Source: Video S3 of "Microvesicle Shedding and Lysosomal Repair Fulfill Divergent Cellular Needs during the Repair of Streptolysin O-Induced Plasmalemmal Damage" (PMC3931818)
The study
The authors expose cultured human cells (HEK 293 and SH-SY5Y neuroblastoma) to streptolysin O (SLO), a bacterial toxin that forms pores in the plasma membrane. They film the living cells and test how they respond to the damage, and whether the response depends on cell type and on the extent and place of injury.

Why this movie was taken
It is a close-up of the response to the toxin, a partial view of one HEK 293 cell transfected with annexin A1-YFP (yellow) and challenged with SLO. Annexin A1 is a cytoplasmic protein that binds membrane phospholipids when intracellular calcium is raised, so its location reports where calcium is high. Single panel, laser scanning confocal microscope, 63x oil lens; the methods give 25°C and buffer with 2.5 mM calcium. The time-lapse spans 157 s; the file has 57 frames, only about 24 of them distinct. There is no printed clock or scale bar, and the time since toxin addition is not stated.

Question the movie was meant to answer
How is annexin A1 distributed in a toxin-treated cell, and what, if anything, changes at the cell edge over time?

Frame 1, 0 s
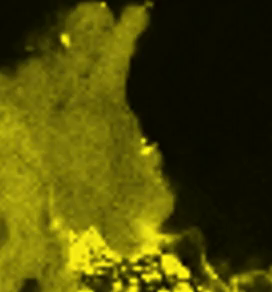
This HEK 293 cell carries annexin A1-YFP, a soluble protein that, at resting calcium, stays dispersed in the cytosol. Streptolysin O binds membrane cholesterol and assembles into large pores, up to about 30 nm wide (PMC6215193), through which calcium from the 2.5 mM buffer can run down a steep gradient. Annexin A1 binds acidic phospholipids on the inner membrane face when calcium rises; on purified membranes submicromolar calcium can suffice (PMC3588008), and the level needed in this cell is not measured. It therefore probably marks where influx outruns the pumps and buffers. The experiment asks where that happens, and what the cell does with the injured membrane.

Across most of the cell, including its two blunt protrusions, annexin A1 is still diffuse, with no continuous rim at the plasma membrane, so bulk calcium is probably below its binding threshold. The response is already local, however: small annexin-rich foci sit along the free edge and near the protrusions, probably sites of calcium entry or annexin-coated membrane. At the cell's lower border, annexin is densely concentrated in a patchwork with dark gaps, continuing into thin outlines beyond. That could be a heavily damaged part of this cell or a permeabilised neighbour; one frame cannot decide. Toxin exposure evidently began before filming.

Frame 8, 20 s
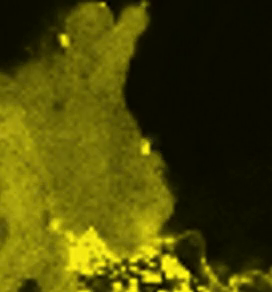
The cell keeps its calcium rise confined. Annexin A1 in the main body and protrusions stays cytosolic and forms no continuous rim, so pumps and any repair are probably keeping pace with influx.

Next to the lower border, by the free edge, an annexin-rich zone fades slowly and steadily, losing about a fifth to a quarter of its excess over the nearby cytosol in 20 s. Annexin binding is reversible, so local calcium may be easing as entry slows, although the membrane could also be leaving the optical section. The dense patchwork below barely changes, which fits annexin held on membrane where calcium stays high.

Midway along the free edge, the annexin-rich cluster rearranges: a small particle sits just outside the main focus from 6 s, lies closer to it by 11 s and can no longer be told apart by 20 s. Cells can shed toxin-bearing membrane as microvesicles, but this inward step fits a fold or tethered body drawn in, or focal drift, better than release. An annexin-positive fragment in the medium at 6 s has no traceable origin.

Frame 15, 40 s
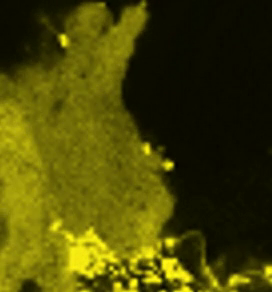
The cell is forming a new, very local calcium response at its free edge. Just below the older annexin focus, a small bud appears by 26 s with annexin A1 at roughly cytosolic level. Its tip is enriched by 34 s, and by 40 s it is a compact, annexin-rich body still touching the edge. Outgrowth therefore precedes visible annexin recruitment. Probably toxin pores let calcium into a small bud whose narrow neck limits exchange with the cytosol, so annexin binds there while the main body, still diffuse, stays below threshold. Such budding could isolate injured membrane for shedding, but no detachment is visible.

A particle beside the older focus is present at 34 s and faint again by 40 s. Its return to nearly the same place supports a tethered body moving through focus rather than release. Near the lower corner, the annexin-rich zone keeps fading, so the earlier response there is still easing or leaving the section. A thin process also becomes visible from the focus beside the rounded protrusion, while the lower patchwork largely persists.

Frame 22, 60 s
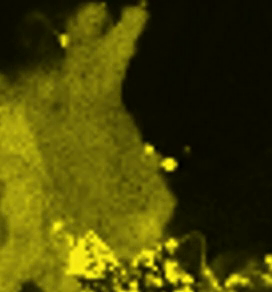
The new bud on the free edge is turning into a larger, annexin-loaded compartment while the cell behind it stays diffuse. Its loaded area roughly doubles between 40 and 60 s, growing steadily to about 54 s and more slowly after that, and it still touches the edge at 60 s. Calcium inside it probably stays above annexin A1's binding threshold, so protein diffusing in through the neck is captured on its membrane. Even spread along the cell edge is absent, which argues that little of that calcium leaks back.

The faint particle beside the older focus persists until about 57 s. At 60 s it is missing there, and a similar one lies farther out in the medium. That revives release of a small vesicle, after I had favoured a tether, but one sighting cannot prove they are the same particle.

The process at the rounded protrusion now curves into a faint arc, perhaps the wall of a thin, annexin-poor bleb. The lower patchwork rearranges only slightly, so annexin there remains membrane-bound.

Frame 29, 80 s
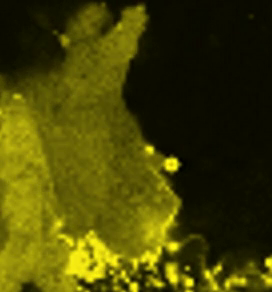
The cell's containment is now failing along part of its edge. By 80 s annexin A1 has moved onto the plasma membrane from just below the bud to the lower corner. No rim was visible at 74 s, and the 77 s frame looks like a repeat, so the switch took at most about 6 s. The main cell's cytosol dims by some 6-9% in the same step while its left neighbour does not, so the rim is probably filled by capture of soluble annexin as calcium crosses the binding threshold. The rim is strongest near the lower corner, beside an annexin-rich zone that stands out more strongly as the cytosol dims, and is absent on the upper free edge. Entry is therefore probably local, with pumps still holding calcium down elsewhere; new pores or leakage from the damaged lower border could be the source.

The bud extends outward between 60 and 74 s and then shows a bright wall with a slightly dimmer centre, supporting annexin bound to the membrane of a swollen, still attached bleb. The small particle in the medium is gone by 69 s, favouring a free vesicle over a tethered one.

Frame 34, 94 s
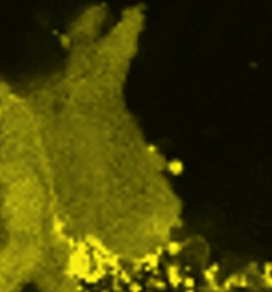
The cell has regained control of calcium along its free edge: the breach there was brief. The annexin A1 rim near the lower corner is still present at 88-91 s and gone by 94 s, as the nearby cytosol regains brightness. The patchwork stays loaded, so this is probably release from the membrane as calcium falls below the binding threshold, rather than general dimming. Such reversal implies that entry slowed enough for pumps to catch up.

Before that, by 88 s, an annexin-rich bleb emerges at the corner where the rim was strongest. By 94 s only a small stub at roughly cytosolic level remains. The cell may have shed the injured membrane, closing the leak, but retraction or annexin unbinding would look similar; no detached bleb is traceable. The older bud sits farther out, its dim centre now filled and its signal about a third lower, with a barely visible connection.

The left neighbour now responds instead. Annexin accumulates along the contact by 88 s, and by 94 s this cell's upper cytosol has lost about a fifth of its annexin while a large inner compartment, probably its nucleus, keeps its level. Soluble annexin has probably been captured on its membrane, so the neighbour is likely the leaking cell.

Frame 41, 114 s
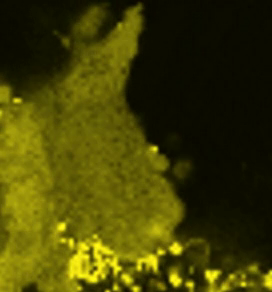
The cell has probably lost or shed its annexin-loaded bleb while keeping its main body below the calcium threshold. The bleb regains signal by 103 s, and by 108 s it is elongated along the line joining it to the cell, perhaps a stretched neck or a second small bleb. By 114 s the bright body is gone, and only a faint round one lies slightly farther out. Because that body is dimmer than the cytosol, simple unbinding inside an intact, in-focus bleb does not explain it; release with drift out of focus, or rupture with loss of contents, fits better, and the break itself was not captured. A second, fainter body has hovered beside the older focus since 94 s.

At the same site, a shoulder of the edge has rounded into a new bleb at cytosolic annexin level, as the first one began, so injury there may be continuing. At the lower corner, the stub is replaced at 103 s by a tiny separate particle, gone by 108 s, which supports shedding there too. No rim returns, although annexin gathers into a small focus just inside.

The left neighbour recovers as well: its cytosol refills by 108 s and the contact line fades, while a bleb at cytosolic level now stands on its upper edge.

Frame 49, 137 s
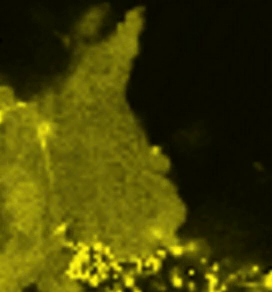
The left neighbour enters a second calcium episode. A small rounded patch at the upper contact becomes enriched in annexin A1 by 128 s, perhaps a bleb squeezed between the cells. By 137 s it is much stronger and a line runs down the contact, while annexin also lines the neighbour's upper edge. That cell's cytosol has dimmed by nearly a fifth since 123 s, whereas its probable nucleus has not, so the neighbour is probably the leaking cell, with soluble annexin captured onto its membrane. The main cell stays diffuse, with no rim on its free edge, which suggests each cell handles calcium separately.

The new bleb on the free edge keeps cytosolic annexin levels for over 20 s, unlike the first, weakening my suggestion of continuing injury there. The faint round body beyond it is barely detectable by 123 s. A faint body farther up at 128 s spreads and fades by 137 s; it could be the shed bleb drifting, or the other faint body that already hovered beside the older focus.

Near the lower corner, the inner annexin focus persists without spreading. The rounded protrusion has kept shrinking in section, probably because the focal plane is creeping, so small edge foci need caution.

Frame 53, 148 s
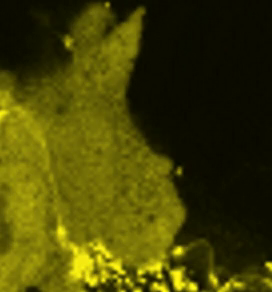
The neighbour's calcium breach peaks and then starts to reverse, while the main cell stays diffuse. By 143 s annexin A1 forms a thick band along the neighbour's upper edge and down the contact, and the upper-edge bleb, until now at cytosolic level, has a lined wall around a dark lumen. Its adjacent cytosol has lost about a third of its annexin since 123 s while its probable nucleus is unchanged. This supports capture of soluble annexin from that cell.

By 148 s the band is mostly gone, only a thin line and a few foci remain, and the cytosol has refilled to about nine tenths of the nuclear level. The focal plane clearly jumps in the same step: the rounded protrusion's section more than doubles, and the dark body in the upper main cell and the faint arc beyond the lower corner return. The jump may account for much of the lost edge signal, but the nuclear level does not change across it, so cytosolic refilling probably reflects real unbinding as calcium falls.

The jump also explains why the contact patch, the focus inside the lower corner and the older free-edge focus vanish together, so none can be read as recovery. A small annexin-positive particle lies outside the free-edge bleb from 143 s, perhaps a shed vesicle of unknown origin. The main cell still has no continuous rim.

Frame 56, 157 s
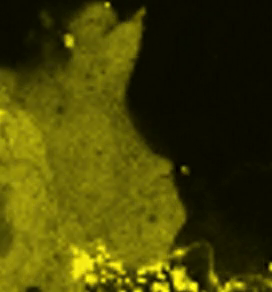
The neighbour completes most of its recovery. The annexin A1 line down the contact and the focus at its lower end are gone by 157 s, and its cytosol again matches its probable nucleus, as before each episode; only a small remnant stays on its upper edge. The frames between look like repeats, so the change cannot be timed within these 9 s. The dark spots in the main cell and the lower patchwork keep their places, so the plane is nearly steady over this interval. Cytosol that refills while the nucleus holds level points to annexin unbinding as calcium falls, although the earlier focal jump still clouds how much membrane signal was truly lost.

The main cell stays below threshold, with no rim. Its second bleb never loaded with annexin and now appears lower, with a narrow cleft beneath. It looked lower from the frame in which the plane jumped, so a different section through it is as likely as retraction. The annexin-positive particle beyond it lies slightly farther out, favouring a free vesicle.

The patchwork remains membrane-bound to the end, probably marking persistently permeabilised material. Overall, annexin binding is local and often reversible, consistent with containment and perhaps shedding of injured membrane.

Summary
Streptolysin O pores admit calcium, and annexin A1 binds the inner membrane where calcium exceeds its threshold, so it probably marks injuries that pumps cannot contain. The main HEK 293 cell keeps annexin A1 cytosolic at 0 s, apart from small foci, beside a dense, probably permeabilised patchwork. A bud grows from its free edge by 26 s, becomes annexin-rich at its tip by 34 s, enlarges steadily to about 54 s and is almost separate at 94 s. Its bright body is gone by 114 s, probably shed or ruptured. Annexin A1 also lines the lower free edge from about 80 to 91 s, as the cell's cytosol dims slightly, and leaves it by 94 s. The left neighbour goes through two episodes. Its cytosolic annexin falls by about a fifth at 94 s and recovers by 108 s, then falls by about a third at 143 s, with bound annexin along its upper edge, bleb and contact, and recovers by 157 s. Its probable nucleus keeps its level throughout. The focal plane drifts slowly until 143 s and jumps back by 148 s, so foci that vanish then prove nothing, but the refilled cytosol supports real unbinding.

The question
In the main cell, annexin A1 is mainly cytosolic, with concentrated foci, an annexin-rich bud and one transient partial rim; the patchwork stays loaded throughout. The edge changes by outgrowth, local annexin loading and probable shedding. The movie answers the question partly. It clearly shows local, uneven distribution (0, 40 and 137 s), a bud that loads while the cell body stays diffuse (26-60 and 94 s), and reversible binding (main-cell rim at 80-94 s; neighbour at 88-108 s). It does not capture detachment: the bud vanishes between 108 and 114 s, leaving a faint body dimmer than the cytosol, which fits release with drift out of focus, or rupture. Without a calcium dye, untreated control or toxin time, this movie alone cannot prove that calcium or repair drove these changes.

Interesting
First, blebs grow out before they load. The main cell's bud appears by 26 s and loads by 34 s; the neighbour's upper-edge bleb stands at cytosolic level from about 108 s and is lined only by 143 s. Another cell filmed in the same study behaves similarly. Annexin may trap calcium-rich membrane in an existing bleb rather than start it. I am fairly sure of the order, given the sparse frames. Rapid z-stacks with a membrane calcium reporter, and annexin A1 knockdown, would test this.

Second, neighbouring cells respond out of step. The main cell's rim is already gone at 94 s, when the neighbour's cytosol is depleted, and the main cell shows no rim during the neighbour's stronger second episode. Each cell probably meets its own bursts of leakage. I am fairly sure of the timing, less of the cause. Calcium imaging of touching cells with labelled toxin would help.

Third, a later bleb at the main cell's free edge, present from 114 s, never visibly loads. Blebbing may thus be separable from high calcium. Its lower outline at the end coincides with the focal jump, so retraction is unproven. I am moderately sure it stays unloaded. Imaging actin, calcium and labelled toxin together, with focus held, would settle it.

